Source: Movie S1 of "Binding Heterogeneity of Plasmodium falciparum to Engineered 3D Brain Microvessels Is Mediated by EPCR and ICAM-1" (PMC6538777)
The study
The authors line a 13-by-13 grid of channels in collagen gel (branches about 80-100 µm in diameter) with primary human brain microvascular endothelial cells, perfuse it with P. falciparum-infected red cells, and study how flow, endothelial activation and host receptors affect their interaction with the vessel wall.

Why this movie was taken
It shows live perfusion of the clonal parasite line IT4var19 (2 × 10^7 infected erythrocytes/ml, mature stages, enriched suspension) in a region of low velocity and low estimated wall shear stress (WSS, 0.15 dyn/cm2). A companion movie shows a region of higher shear. Unlabelled greyscale transmitted-light view, single panel, with channels around a square of collagen. TNF-α activation is not mentioned for this movie. The printed clock (min:s, time since perfusion began) runs from 03:23 to 03:32 over 249 frames; the caption calls it real time. No scale bar; flow direction is not given.

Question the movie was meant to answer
How do perfused infected erythrocytes move and distribute in a low-shear region of the microvessel grid?

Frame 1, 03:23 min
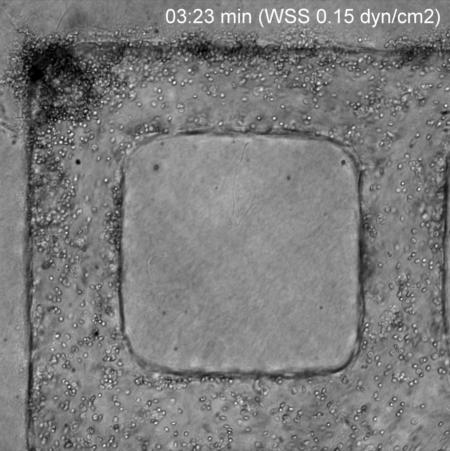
Human brain endothelial cells line these channels in collagen gel, forming a vessel wall around a solid square of matrix, while erythrocytes carrying mature P. falciparum pass through the lumen. From other work, mature parasites display PfEMP1 adhesins on knobs at the red cell surface. The IT4var19 variant binds endothelial protein C receptor, allowing infected cells to sequester in microvessels and escape clearance by the spleen. Capture depends on bond formation outpacing fluid drag, so the movie asks what these cells do where wall shear is only 0.15 dyn/cm2, well below typical values in living microvessels.

After more than three minutes of perfusion, infected erythrocytes already populate every branch, as singles and small clusters of round cells. Their distribution is uneven: they are packed into a dark, multilayered mass at the outer corner, where two branches join in a bend, and crowd along the outer wall and parts of the collagen square's edge. Slow flow at the corner probably lets cells settle and collect there. Receptor binding, cell-to-cell clumping and simple sedimentation could all contribute, and one frame cannot separate attached cells from drifting ones. The endothelial borders look continuous, though individual endothelial cells are not resolved.

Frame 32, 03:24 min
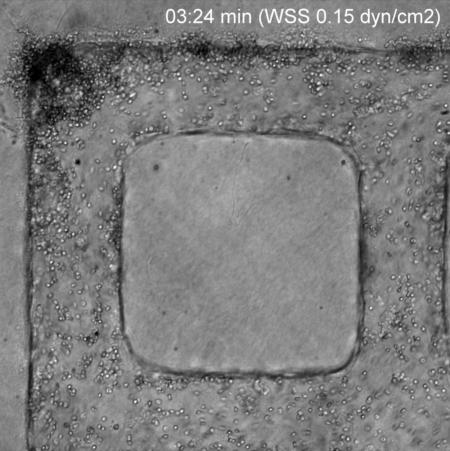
The infected erythrocytes now separate into two populations: a stream that follows the channels and cells held at the walls. Free cells run up the left branch toward the outer corner, round the bend and along the upper branch, while the lower branch carries cells away from the left one and the right branch carries them toward the far upper junction. The slower free cells, probably close to the channel floor, cover about seven cell widths a second, roughly 50 µm/s, and those in faster layers move near 0.2 mm/s. In about one second most free cells have therefore been replaced, and some look stretched, probably by motion blur.

Meanwhile the corner mass, the crowding along the outer wall and the rows hugging the collagen square's left and lower edges keep their places. A loose cluster beside the square's lower left corner shifts by less than a cell width.

This fits laminar flow, in which cells in midstream are carried along while those near the endothelium feel little drag and have time to form bonds. Receptor binding probably helps hold them, but cells sheltered in still fluid would look similar.

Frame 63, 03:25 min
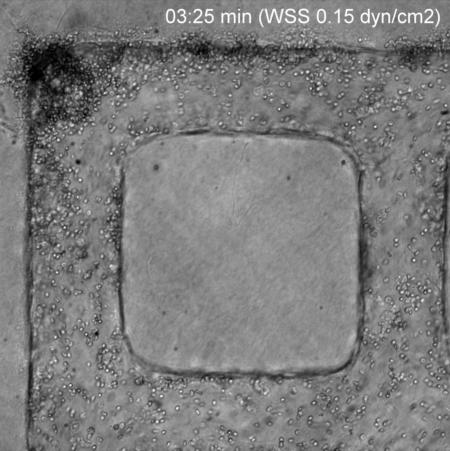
The flow keeps sweeping most infected erythrocytes through the branches, while a held minority stays in place, and not only along the side walls. Beside the collagen square's lower left corner, the loose, ring-like cluster remains, but some of its cells creep downstream at only about 5 µm/s, roughly a tenth of the pace of the slow free cells. Such creep fits cells rolling on, or dragged along by, transient bonds.

A short file just above it, well inside the lumen, does not move. In the companion close-up of this site the file's lower cells and those clinging to the dark speck below were already fixed at 01:48, and more joined by 03:15, some drawn out from their anchor. These cells probably rest on endothelium lining the channel floor.

The corner mass stays anchored, but its inner margin changes slightly in texture, so cells there may be shifting, or others passing above or below. The right branch also holds a broad patch of stationary cells. A loose clump drifting slowly past its outer side makes that patch look more compact. No net build-up is evident.

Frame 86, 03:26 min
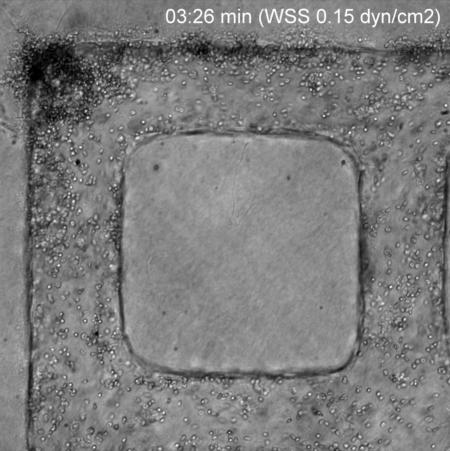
Part of the loose cluster beside the collagen square's lower left corner now breaks away, the first clear release of infected erythrocytes. For more than two seconds its cells had held or crept. Around the turn to 03:26 the ring loses its shape, and its cells slide downstream together, reaching the underside of the dark speck by the end. They accelerate from about 5 µm/s to roughly the 50 µm/s of the slow free cells, as expected when the bonds holding a group fail. Drag on a clump and knocks from passing cells could both pull it loose, but the trigger is not visible. A pair or so of cells stays behind at the old site.

The short file above the speck remains, although it lies in the same stream, so its attachment is firmer. In the right branch the drifting clump has moved on, leaving the stationary patch it overlapped. A small group in the upper branch, away from the side walls, also keeps its place, as do the corner mass and outer-wall crowding.

A shear of 0.15 dyn/cm2 implies mean flow of very roughly 0.2 mm/s, which matches the faster cells. Retention here is therefore a balance of holding and letting go.

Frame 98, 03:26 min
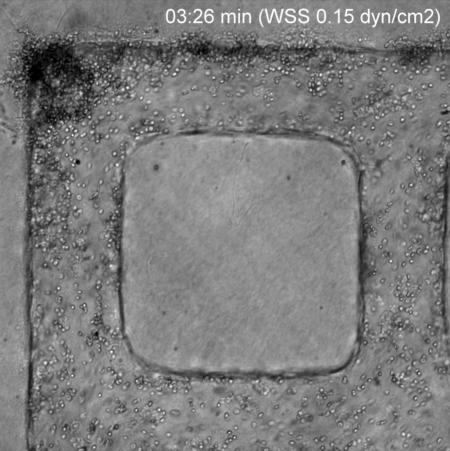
The released cluster is now being carried up the left branch. Over roughly half a second its cells slide from the collagen square's lower left corner onto and past the dark speck, several cell widths in all, and the leading ones reach the lower end of the short file. They travel with the slow free cells around them, so they are probably close to the channel floor. A loose group beside them moves the same way, toward the outer corner.

The cells already attached at the speck and in the file stay where they were while the released cells pass over or among them. The crowding around the speck is therefore mostly traffic, not new capture. At the original site only a few cells remain, on the side nearer the lower branch.

The upper-branch group, corner mass and row beneath the square also hold, so the release is local and the vessel does not shed its deposits generally. Strongly bound and weakly bound infected cells can evidently lie within a few cell widths of each other. Differences in PfEMP1-EPCR bond number, local receptor density or attachment to neighbours could explain this, but the movie does not report them.

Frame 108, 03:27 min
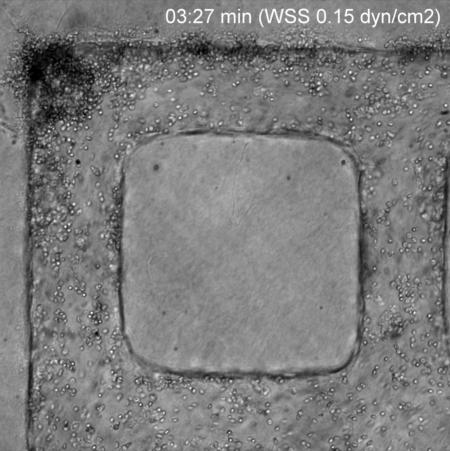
The tail of the released cluster is now passing the dark speck, while its leading cells overlap the lower part of the short file. In less than half a second the moving cells shift from both sides of the speck to mostly the side nearer the outer corner. A small loose group in the left branch moves the same way by about two cell widths, at the pace of slow free cells.

The speck itself is probably a stationary particle on the floor, but it is also an anchor: in the companion close-up of this site, infected cells had clung to it since before 01:48, and a chain had grown from its upstream side. That small attached chain is still here beneath the passing cells. Particles or rough places could therefore seed deposits as well as receptors, by giving cells something to lodge against.

The corner mass, the dark group in the upper branch and the row beneath the square hold their places. None of the released cells has clearly stuck to the file so far, so contact with already held cells is not enough to recapture them at once.

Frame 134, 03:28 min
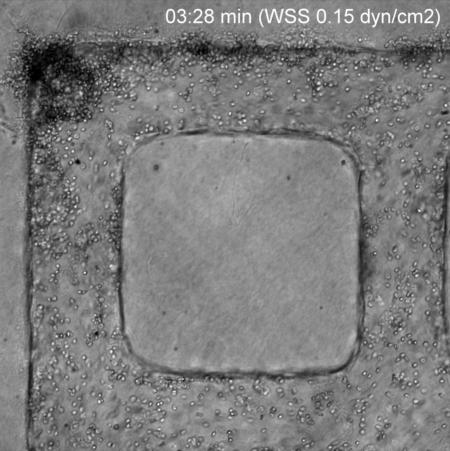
The stream cuts along the inside of the bend, leaving the outer corner sheltered, where infected erythrocytes stay packed. A small elongated clump can be followed past a second dark speck near the bend and round the collagen square rather than into the corner mass. It covers about eight cell widths in a second, 50 to 60 µm/s. The clump travels more slowly than the estimated mean flow of 0.2 mm/s, so it is probably near the channel floor. Behind it, cells released from the cluster at the square's lower left corner clear the short file and continue up the left branch, while the file itself remains.

At low Reynolds number, streamlines shorten across a bend and leave the outer corner nearly stagnant. Sedimentation and cell-to-cell contact could therefore sustain the mass even without PfEMP1–EPCR binding. Adhesion is more plausible for the row lining the square's rounded corner, which holds while neighbours are replaced, though drag is low there too. The upper-branch group also stays. A compact group in the lower branch combines stationary cells with others drifting past. No net accumulation is clear.

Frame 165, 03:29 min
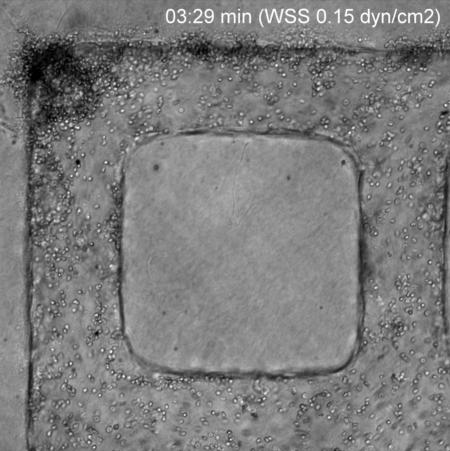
The stream now carries infected erythrocytes around the bend from the left branch into the upper one. The elongated clump rounds the collagen square and enters the upper branch, covering about eight cell widths in just over a second, roughly 45 µm/s. A second clump ahead of it drifts the same way at about 70 µm/s. Blurred streaks nearby curve along the same path, so some cells move faster in other layers of the lumen.

The elongated clump turns and changes outline without breaking up, so its cells are probably held together, although co-travelling neighbours could look similar. It passes the endothelium without arresting, showing that low shear alone does not make every cell stick on first approach.

In the left branch, a single cell does the opposite. It comes up the channel at about 45 µm/s, then slows to about 10 µm/s by the end while its neighbours keep their speed. Such braking suggests that it has touched the floor endothelium and begun to form bonds. The row on the square's rounded corner holds as cells pass, which favours attachment there; the sheltered corner mass also stays, though settling could account for it. No net build-up is evident.

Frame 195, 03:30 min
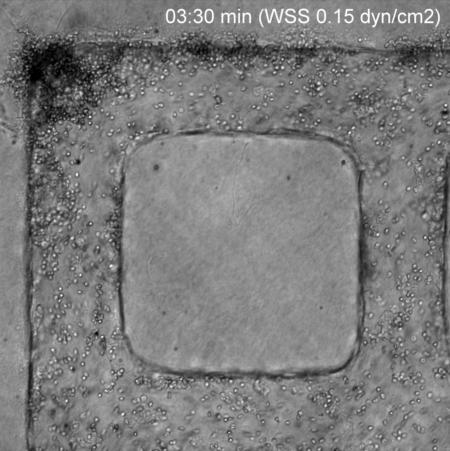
One infected erythrocyte is captured in the left branch. The cell that had begun to slow creeps less than two cell widths further and comes almost to rest, while free cells stream past it. Slowing and stopping over about a second fits a cell rolling on brief bonds until enough hold it, as PfEMP1–EPCR binding could do, though the receptor is not shown. Near the dark speck by the square's lower left corner, a small string of cells also lags far behind the stream, at about 10 µm/s, and seems to be stalling.

Elsewhere the stream keeps carrying cells past the retained minority. The second clump in the upper branch passes just beneath the dark upper-branch group and ends beside a loose patch at the junction beyond the square's far upper corner. It covers about thirteen cell widths in 1.2 seconds and slows from roughly 95 to 55 µm/s as it nears the junction, where the two branches' streams meet. Individual cells in the patch stay put while others pass, as do cells along the right branch's outer wall.

The upper-branch group holds but becomes broader, as passing cells overlap it or pause against it. The corner mass is unchanged.

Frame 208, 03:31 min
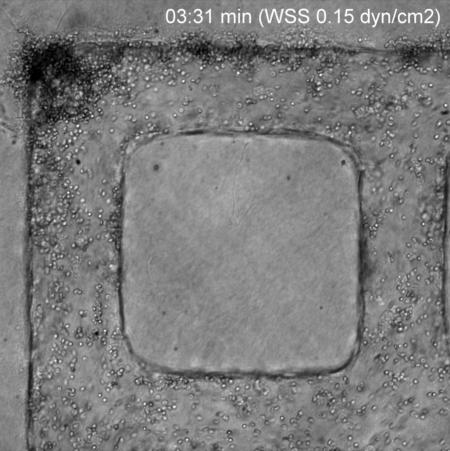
The infected erythrocytes in the left branch show firm retention. The short file above the dark speck, lined up along the flow, and a tight little group at the collagen square's lower left corner hold position to within about a cell width for roughly half a second. The recently captured single cell also stays. The string of cells that had been stalling comes to rest beside the speck, leaving a small new group there, while one cell slides on downstream. Cells around them rearrange as others pass, and a darker clump travels up the branch toward the bend.

Unattached cells near the floor cover three or four cell widths in this time, so these cells are attached, not merely resting in slow fluid. PfEMP1–EPCR bonds are a likely anchor: in similar 3D brain microvessels, blocking EPCR cut IT4var19 binding by more than half, but least in the lowest-flow region [PMC11646604]. At shear this low, other contacts such as lodging against neighbours or the speck may therefore matter too.

The junction patch looks fuller, but its newcomers may be in transit. The sheltered corner mass is unchanged.

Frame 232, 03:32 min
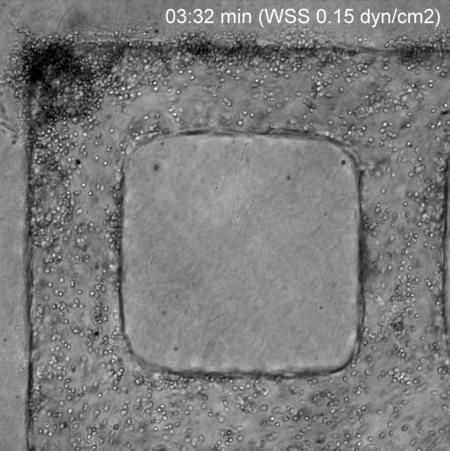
Firm retention of infected erythrocytes in the left branch now outlasts a further second of flow. The short file above the dark speck keeps its cells on the same line, and the newer group beside the speck and the single captured cell stay where they stopped, while most cells around them are replaced several times. The file has kept its site since the start of the movie, long enough for unattached floor cells to travel the length of the branch. PfEMP1–EPCR bonds are a likely anchor, but an uninfected or receptor-blocked control in this region would be needed to show it.

The tight group at the collagen square's lower left corner lengthens as more cells gather on its upstream side. Cells already held probably obstruct or catch those arriving behind them, although some of the newcomers may only be pausing.

Elsewhere the stream dominates. The junction patch looks more drawn out as recent arrivals pass through, but the cells at its base stay, as do the right-branch patch, the sheltered corner mass and the upper-branch group. No net build-up is clear across the whole field, so at this low shear most visible free cells pass while a minority stays at particular sites.

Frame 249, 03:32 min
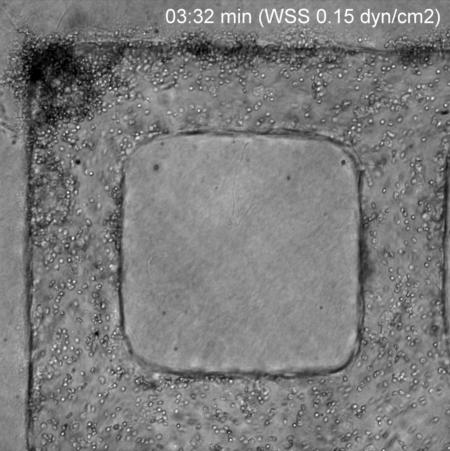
The infected erythrocytes end the movie in the same divided state: a stream passing through and a minority held at fixed sites. Over roughly the last half second, free cells in the left branch are replaced again, while the tight group at the collagen square's lower left corner, the group beside the dark speck and the row beneath the square stay. The tight group loses some of the cells that had just gathered at its upstream side, so those were loosely held. The short file above the speck looks thinner and fuller by turns as cells pass over it, but its own cells keep to the same line.

Late on, a darker clump appears against the row near that corner. It slides more than a cell width along the row within a tenth of a second, so it is passing rather than sticking. The corner mass and the upper-branch group keep their places.

Over these nine seconds, retention at low shear is patchy and in balance: captures and releases both occur, but the total held does not grow. Brief near-wall contact plus PfEMP1–EPCR binding could explain the held cells, with sheltered settling adding to the corner mass. Most of the build-up must have occurred before 03:23.

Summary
Brain endothelial cells line the perfused channels, and erythrocytes carrying mature parasites meet that lining while fluid drag pulls them onward. At 03:23 they already filled the branches, with a dense mass in the outer corner and crowding along the outer wall. Free cells ran up the left branch, round the bend and along the upper branch, at about 50 µm/s in the slower layers and near 0.2 mm/s in faster ones, while a minority kept its sites. At 03:26 a loose cluster at the collagen square's lower left corner, which had been creeping at about 5 µm/s, broke away and was swept past a dark speck and a short file of cells. Between 03:28 and 03:30, clumps rounded the square, leaving the corner sheltered. From 03:29 to 03:30 a single cell in the left branch slowed and stopped, and a short string of cells came to rest beside the speck by 03:31.

The upper-branch group, the left-branch file, and patches in the right branch and at the far junction stayed throughout. Gains and losses balanced, with no net build-up. In similar microvessels EPCR blockade cut IT4var19 binding by more than half, though least at the lowest flow [PMC11646604]; EPCR is a likely anchor here, but settling, clumping and trapping could contribute.

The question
This movie answers it largely. At low shear, infected erythrocytes do not spread evenly: most drift past, some in clumps, while a minority stays at the side walls, in patches probably on the channel floor, and in the sheltered corner. The held cells are not all alike: some are fixed, some creep, some let go and a few are newly captured. The companion close-up shows that the file and the speck's cells were attached from 01:48 and that more joined by 03:15. The dependence on EPCR is not resolved. Nine seconds, beginning after three minutes of perfusion, cannot show how the larger deposits formed, and this region alone cannot establish a shear effect.

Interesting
1. Round cells lie beyond the outer wall line around the corner and along the upper branch, and stay still, although I called the endothelial border continuous. They could have leaked into a gap in the gel, or occupy a wider part of the lumen at another depth. Their position is clear, the cause uncertain. Confocal stacks with endothelial junction labels and a perfused dextran would test this.

2. Held cells seem to recruit others. The file lies along the flow, the chain on the speck grew from its upstream side in the companion close-up, and the tight group nearby gathered cells upstream. Held cells might obstruct or catch arrivals. Confidence is moderate for the growth, low for the mechanism. Tracking labelled cells could measure whether arrests cluster at held cells, with EPCR blocked or not.

3. One cluster crept and then left almost together, while clumps rounded the bend largely intact without arresting. Infected cells may adhere to one another, which could limit or aid capture. Confidence is high that groups travel, low that they are bonded. Compare clump survival and release between uninfected cells, knobless parasites and gently dispersed suspensions.

